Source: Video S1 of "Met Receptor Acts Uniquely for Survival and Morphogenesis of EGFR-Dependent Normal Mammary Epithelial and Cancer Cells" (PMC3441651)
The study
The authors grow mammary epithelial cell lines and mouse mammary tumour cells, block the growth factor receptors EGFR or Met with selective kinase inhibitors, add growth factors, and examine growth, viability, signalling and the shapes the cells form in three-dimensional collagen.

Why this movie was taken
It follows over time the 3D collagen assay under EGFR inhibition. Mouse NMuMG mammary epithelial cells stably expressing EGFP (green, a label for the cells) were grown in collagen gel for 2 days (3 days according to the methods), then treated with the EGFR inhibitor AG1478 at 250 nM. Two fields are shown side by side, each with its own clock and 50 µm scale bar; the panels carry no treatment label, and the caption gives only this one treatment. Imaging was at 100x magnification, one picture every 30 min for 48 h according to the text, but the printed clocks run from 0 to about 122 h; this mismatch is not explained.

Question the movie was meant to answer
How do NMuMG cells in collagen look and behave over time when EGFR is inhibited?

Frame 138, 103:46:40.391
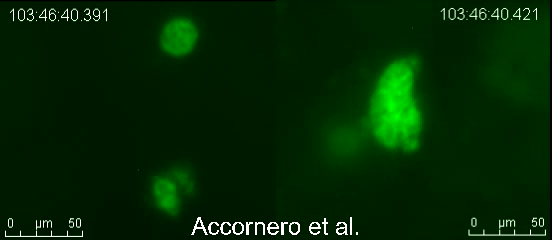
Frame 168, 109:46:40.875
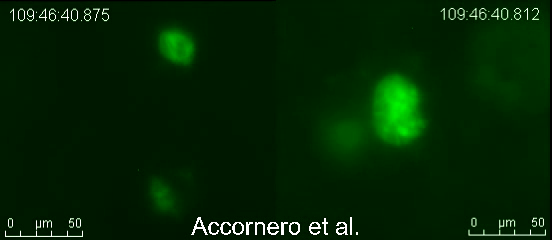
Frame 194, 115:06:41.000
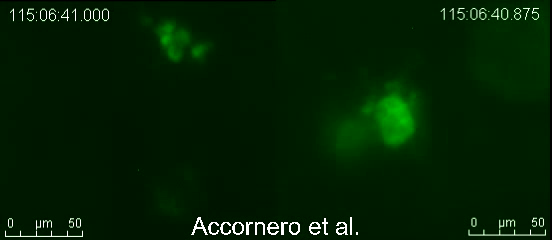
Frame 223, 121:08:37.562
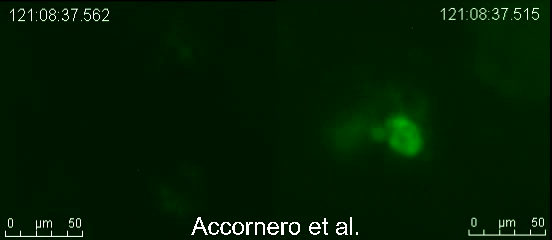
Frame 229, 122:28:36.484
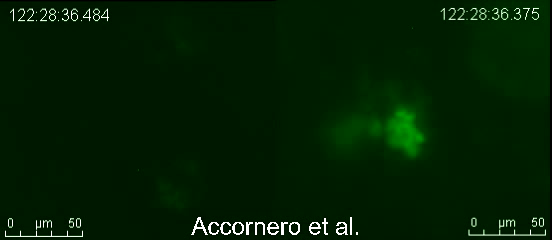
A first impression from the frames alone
Each small group switches abruptly from smooth to knobbly while its neighbour in the same medium stays intact. Seen: the round cluster is smooth at 100:26 and knobbed at 101:06; the former spindle is compact at 113:26 and knobbly at 113:46; the core is smooth at 121:28 and knobbed by 122:28. Within a group most of the outline changes inside an hour, yet the two groups sharing the left field break up about 13 h apart. Independent random deaths should more often remove one cell at a time. Inference: cells in a small group may be coupled, through junctional tension, gap junctions or death-induced loss of shared adhesion, so that one failure triggers the rest. The larger branching group first sheds at its edges, so coupling may be limited to small groups. The outline shows loss of cohesion, not the moment each cell dies.

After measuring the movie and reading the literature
Drug-starved cell clusters crumble at different times
In one movie of mammary cells with EGFR blocked, two small cell balls in the same field began to crumble about 12 hours apart, but only one of the three groups followed changed abruptly, and the movie cannot show whether one failing cell sets off the rest.

What this movie cannot test comes first. It shows outlines, not deaths, and single cells are not resolved, so whether one failing cell sets off its neighbours is untested. What can be tested is how quickly, and when, each group loses its smooth outline.

Three groups were followed. The former spindle does change abruptly: about half its outline moves within one hour, against 0-17% per hour before. The round cluster does not. It grows two corner knobs at frame 124, keeps a smooth core beside shed pieces, and its solidity falls from 0.97 to 0.71 over about 4 h. The branching core sheds cells at its edge, becomes smooth again and repeats this; its last knobbly phase is cut off by the end of the film. So the claimed abruptness holds in 1 of 3 groups.

The difference in timing is real for the one same-field pair: sustained loss of outline starts at about 25 h in one and 37 h in the other. Onsets do not fall on refocus breaks. The neighbour's steady sharpness supports the first onset; no such same-field control remains for the second. The jump of the printed clock to 100 h is best read as day-and-hour notation (inference).

In Video S2, 14 inhibitor-treated objects chosen by a fixed rule gave no abrupt break-up at the frames viewed and one gradual one; many simply faded or stayed round. One group at the panel edge, outside the rule, did change suddenly. Whether this is specific to the drug could not be tested, since branching also lowers the measure in the other panels.

Why should cells within a group fail closer together than cells in different groups? Sparse seeding suggests clones, and related cells are known to die at similar times without proximity being the cause. I put shared ancestry and local conditions at about 50%. This does not fully explain the spindle's single-step change, which fits mechanical release or loss of neighbour protection equally well. EGFR-dependent protection around dying cells is known in MCF10A, clustered death after loss of EGFR signalling in flies, and AG1478 lowers p-ERK in these cells.

The source paper states that all cells die and prints the knobbly end state (Fig. 5); the passages and figures opened do not describe its timing. What is left as new is a small descriptive detail: different start times, and mixed stepwise and sudden break-up. Clonal against mixed-colour groups with a caspase reporter would decide the cause.

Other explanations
All are untested in cause.
(1) Loss of the EGFR/ERK survival pulse lets one death bring on neighbours, about 17%. For: such protection exists in MCF10A; clustered death follows low EGFR signalling in fly tissue; AG1478 lowers p-ERK and p-AKT in these NMuMG cells (Fig. 2B); the spindle's abrupt change (1 of 3). Against: smooth remainders in 2 of 3; no abrupt break-up in the 14 rule-picked S2 objects.
(2) Mechanical release, one failed junction or anchor opening a taut ball, about 18%. For: the spindle opened in one 20 min step after hours as a compact ball. Against: no tension or adhesion measurement; does not explain the slow round cluster.
(3) Gap-junction spread of a death signal, about 3%: known for photodynamic injury (abstract only); no evidence here.
(4) Imaging makes several earlier single events look like one, about 12%: 2D projection, low resolution, and no same-field focus control for the spindle. Against: onsets avoid refocus breaks and the changed shape persists for hours.

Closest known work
Nearest in mechanism: PMC11472926 (opened), Drosophila larval epidermis, where reduced EGFR/ERK signalling switches isolated to clustered apoptosis, tested against random simulations. Same: low EGFR signalling and grouped loss. Differs: flat fly tissue with ERK and death readouts. Left as new here: only a description of when 3 mammary clusters in collagen lose their outline under AG1478.
PMC10108703 (opened): EGFR-mutant fly embryos, where a few extrusions start epithelial collapse in tens of minutes. Differs: embryo morphogenesis.
PMC11308913 (opened): tutorial restating Gagliardi 2021, EGFR-dependent ERK/Akt waves protect neighbours of dying MCF10A cells for 3-4 h. Differs: 2D, protection.
PMC6299096 (opened): sister and cousin death times correlate, not explained by proximity. Differs: colon cancer cells, cisplatin.
PMC6303304 (opened): sister times-to-death correlate in leukaemia cells on vincristine.
PMC5028019 (opened): EGFR blockade shrinks carcinoma spheroids; no break-up timing.
PMC4496347 (abstract only): gap-junction bystander apoptosis.

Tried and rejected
Rejected: refocus as the cause of the onsets; a real 76 h gap in the clock (inference); one-hour break-up as a general rule (1 of 3 groups; 0 of 14 rule-picked S2 objects). Inconclusive: exchangeability calculation (assumes cell numbers); drug specificity by solidity (confounded by branching and neighbours); moving-outline fraction near focus changes. Corrected from the first version: a wrong conversion of the spindle's warning interval (4 h 40 min is a direct clock difference); an outline range that omitted higher and lower windows; verdict changed from 'not supported' to 'cannot tell'; S2 sample no longer only hand-picked.

